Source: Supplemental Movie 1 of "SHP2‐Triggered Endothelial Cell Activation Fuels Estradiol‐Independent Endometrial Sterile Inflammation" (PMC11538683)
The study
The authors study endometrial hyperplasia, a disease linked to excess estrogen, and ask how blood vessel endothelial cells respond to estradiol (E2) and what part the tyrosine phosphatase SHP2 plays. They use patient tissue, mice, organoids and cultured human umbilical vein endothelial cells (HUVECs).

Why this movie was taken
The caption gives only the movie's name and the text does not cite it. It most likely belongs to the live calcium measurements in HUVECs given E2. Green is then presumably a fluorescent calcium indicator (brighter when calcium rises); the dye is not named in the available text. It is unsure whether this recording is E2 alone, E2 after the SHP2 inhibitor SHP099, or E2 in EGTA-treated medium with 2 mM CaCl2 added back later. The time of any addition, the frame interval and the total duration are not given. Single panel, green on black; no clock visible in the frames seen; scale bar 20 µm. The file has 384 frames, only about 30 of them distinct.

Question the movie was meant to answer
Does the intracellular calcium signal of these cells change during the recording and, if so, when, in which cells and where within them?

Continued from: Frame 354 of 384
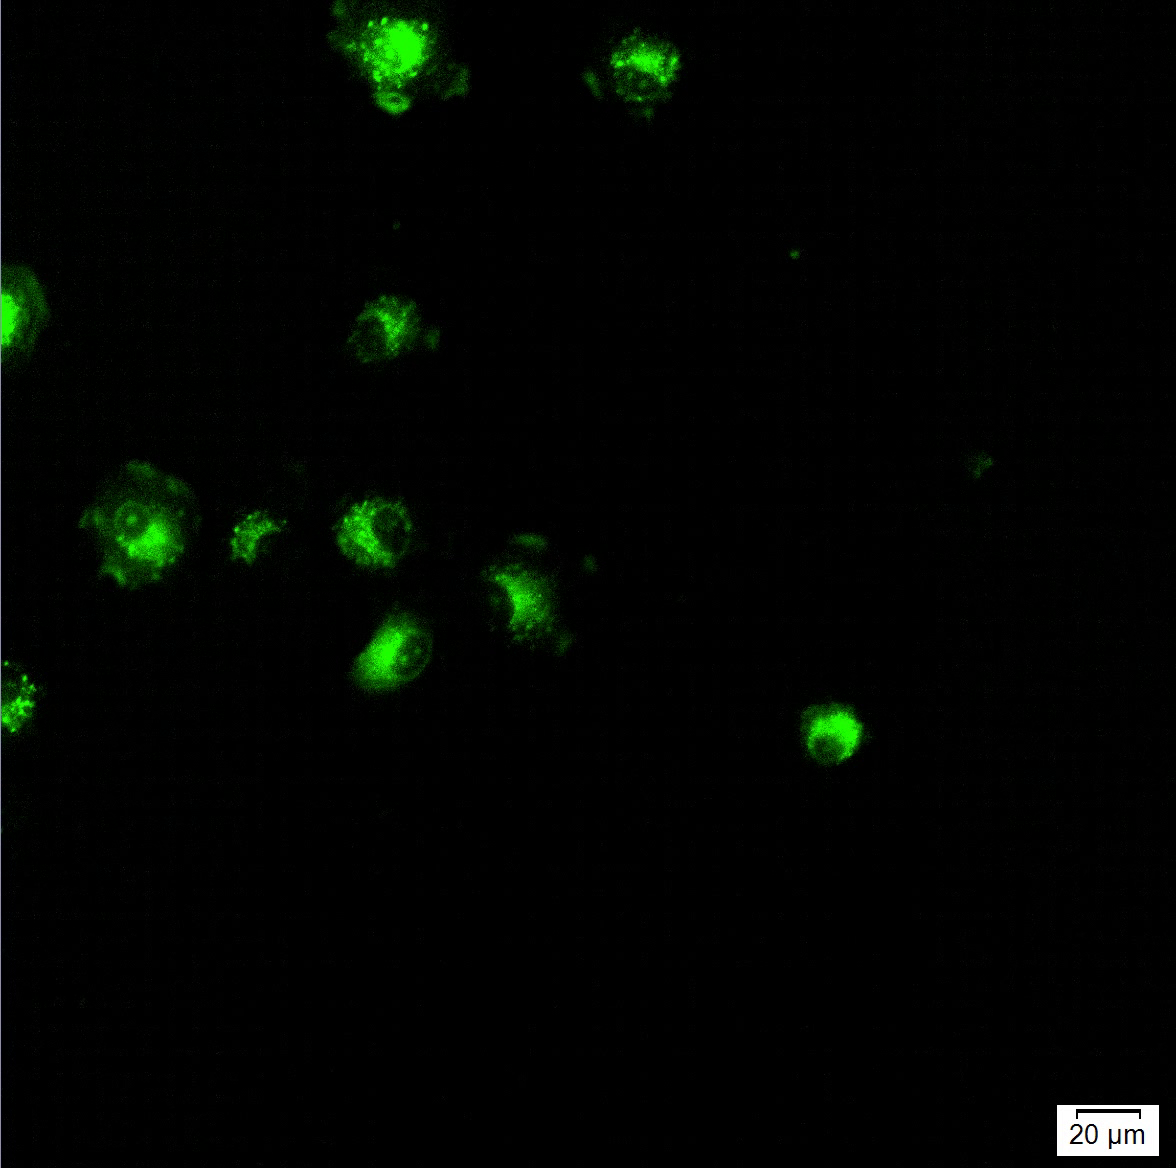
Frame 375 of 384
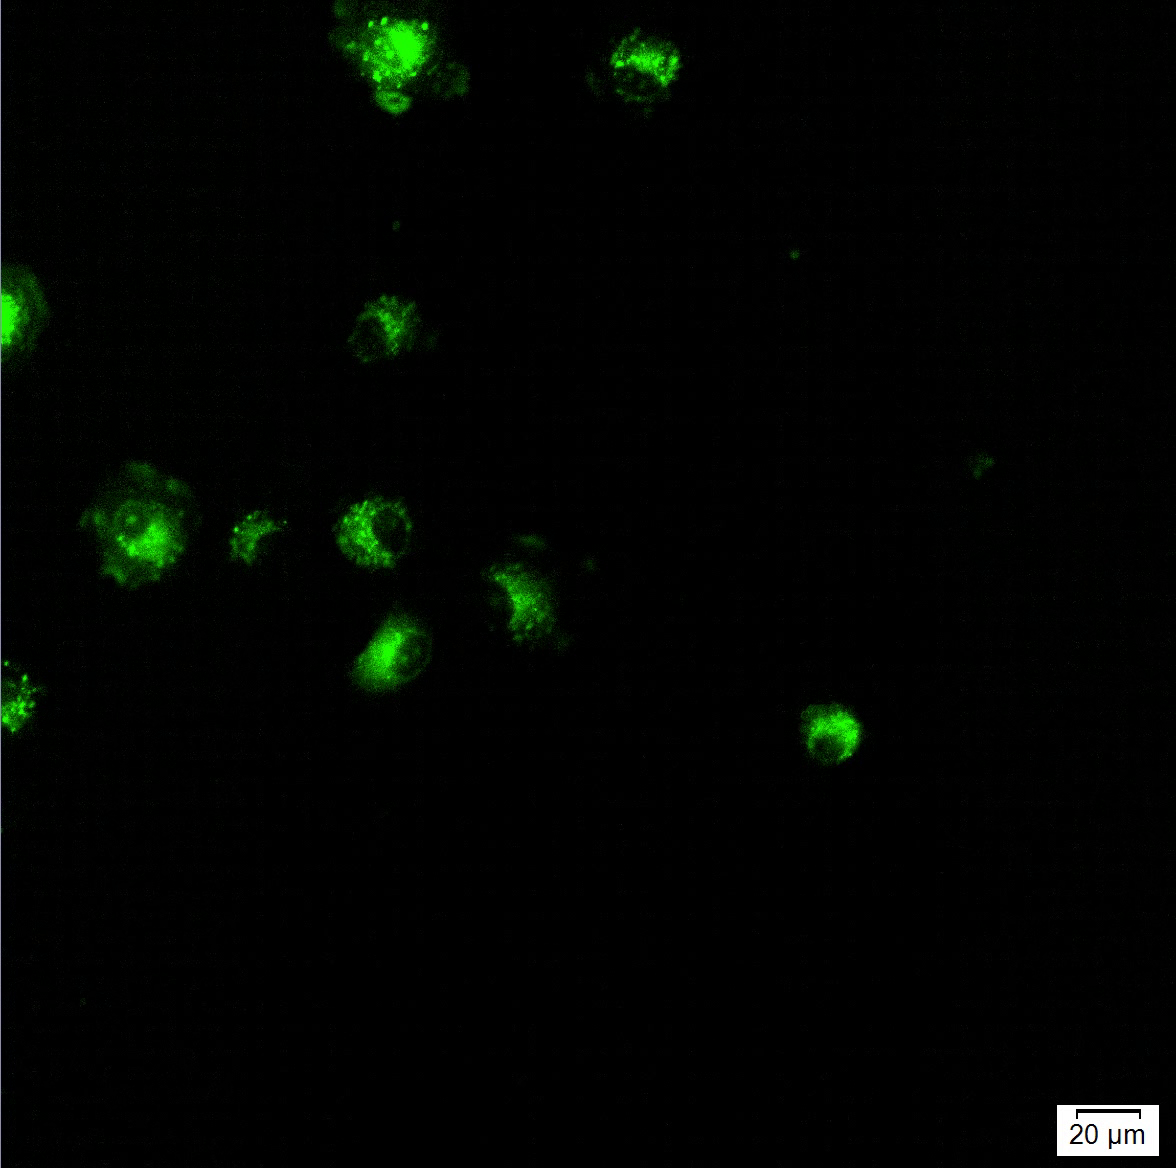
The endothelial cells that were dimming keep losing diffuse signal, as expected if PMCA and SERCA are lowering cytosolic calcium. Nothing changes by frame 357. By frames 365 and 375 the margin patches of the crescent-shaped cell, which had held longer, fade strongly, and those of the cell above the row and the far cell of the upper pair shrink further, while many perinuclear puncta persist. Thin cytoplasm has much membrane per volume, so pumping could clear it quickly, whereas dye held in organelles would report little of that fall. The rounded cell also dims and looks grainier.

The six dimming cells now lie below their level just before the frame-328 rise, and nucleolus-like spots have largely gone from most of them. Falling calcium alone need not do that; loss of soluble dye, bleaching or focus may contribute. The leftmost cell, the smooth cell and the nearer cell of the upper pair stay well above that earlier level and weaken by only about 6–11%, and the leftmost cell still shows its margins and nucleolus-like spot. The clump is nearly unchanged. Calcium clearance in some cells and a sustained level in others remains plausible but unproven.

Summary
Endothelial cells keep cytosolic calcium low with plasma membrane pumps (PMCA) and ER reuptake (SERCA). In other work, estradiol can act through membrane-associated receptors and phospholipase C to release ER calcium; depleted stores then open Orai channels, and SHP2 may tune the upstream kinases. None of these molecules is visible here.

About ten cells begin dim and punctate and stay so until just before frame 106, when all blur, dim and shift slightly together, which points to a disturbance of focus. From frame 127 to 157 their signal climbs well past the starting level in two groups of cells, while nuclear spots, thin margins and an isolated clump also come into view. It then only creeps upward through frame 317, as does the clump. In one step at frame 328 nearly all cells brighten together. By frames 338–375 six cells fall below their pre-328 level while keeping puncta, whereas the row's leftmost cell, the smooth cell and the nearer cell of the upper pair hold most of theirs. This could be a shared calcium rise followed by cell-specific clearance, but focus or dye changes could contribute. Real times are unknown.

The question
Partly. The presumed calcium signal changes, but the movie does not prove that calcium does. Frames 127–157 show a staggered rise: the small middle cell, third cell, crescent-shaped cell, smooth cell and far cell of the upper pair gain most by frame 137; the leftmost and rounded cells gain most by frame 147, when the cell above the row and the nearer cell of the upper pair gain again. The clump brightens then too, so focus explains at least part. Frame 328 is the best candidate: perinuclear cytoplasm rises by about 40–80% in most cells, with saturation, and margins and nucleoplasm also lift. The clump loses about 70% at the same moment, so brighter illumination is unlikely but a focus shift is not excluded. Afterwards cells diverge: the margins of the leftmost cell and the nearer cell of the upper pair brighten further at frame 338 while other cells already fall. Even the small middle cell ends several times brighter than at frame 1. No wave or origin separates store release from entry, and nothing identifies estradiol, SHP099 or calcium re-addition as the cause.

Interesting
1. The late-dimming cells lose cytoplasmic haze and mostly lose their nucleolus-like spots, but keep puncta, and fall below their level before frame 328. Besides falling calcium, they may be losing soluble dye through transporters or a damaged membrane, or leaving the focal plane. Confidence is low to moderate. Test with a calcium-insensitive co-dye, z-stacks, propidium iodide, probenecid and a final ionomycin response.

2. The leftmost cell keeps its bright cytoplasm, margins and nucleolus-like spot while the small middle cell beside it, about 35–40 µm away, loses its haze, margin and spots. It may have sustained Orai entry, slower pumping, or more dye or a different height. Confidence in the difference is high, but low in its cause. Test with a ratiometric cytosolic indicator, z-stacks, and Orai or PMCA blockers.

3. Peripheral lobes around the nearer cell of the upper pair are faint from about frame 137, brighten at frame 328 and stay in place, and the leftmost cell's visible footprint reaches about 35–40 µm. This fits existing thin cytoplasm becoming detectable better than new blebs or spreading. Meanwhile, some patches beside the far cell of the upper pair and the middle and third cells of the row vanish between frames 328 and 344; they may be retracting, losing dye or leaving focus. Confidence is low. Test with a membrane marker, transmitted light and actomyosin inhibitors.

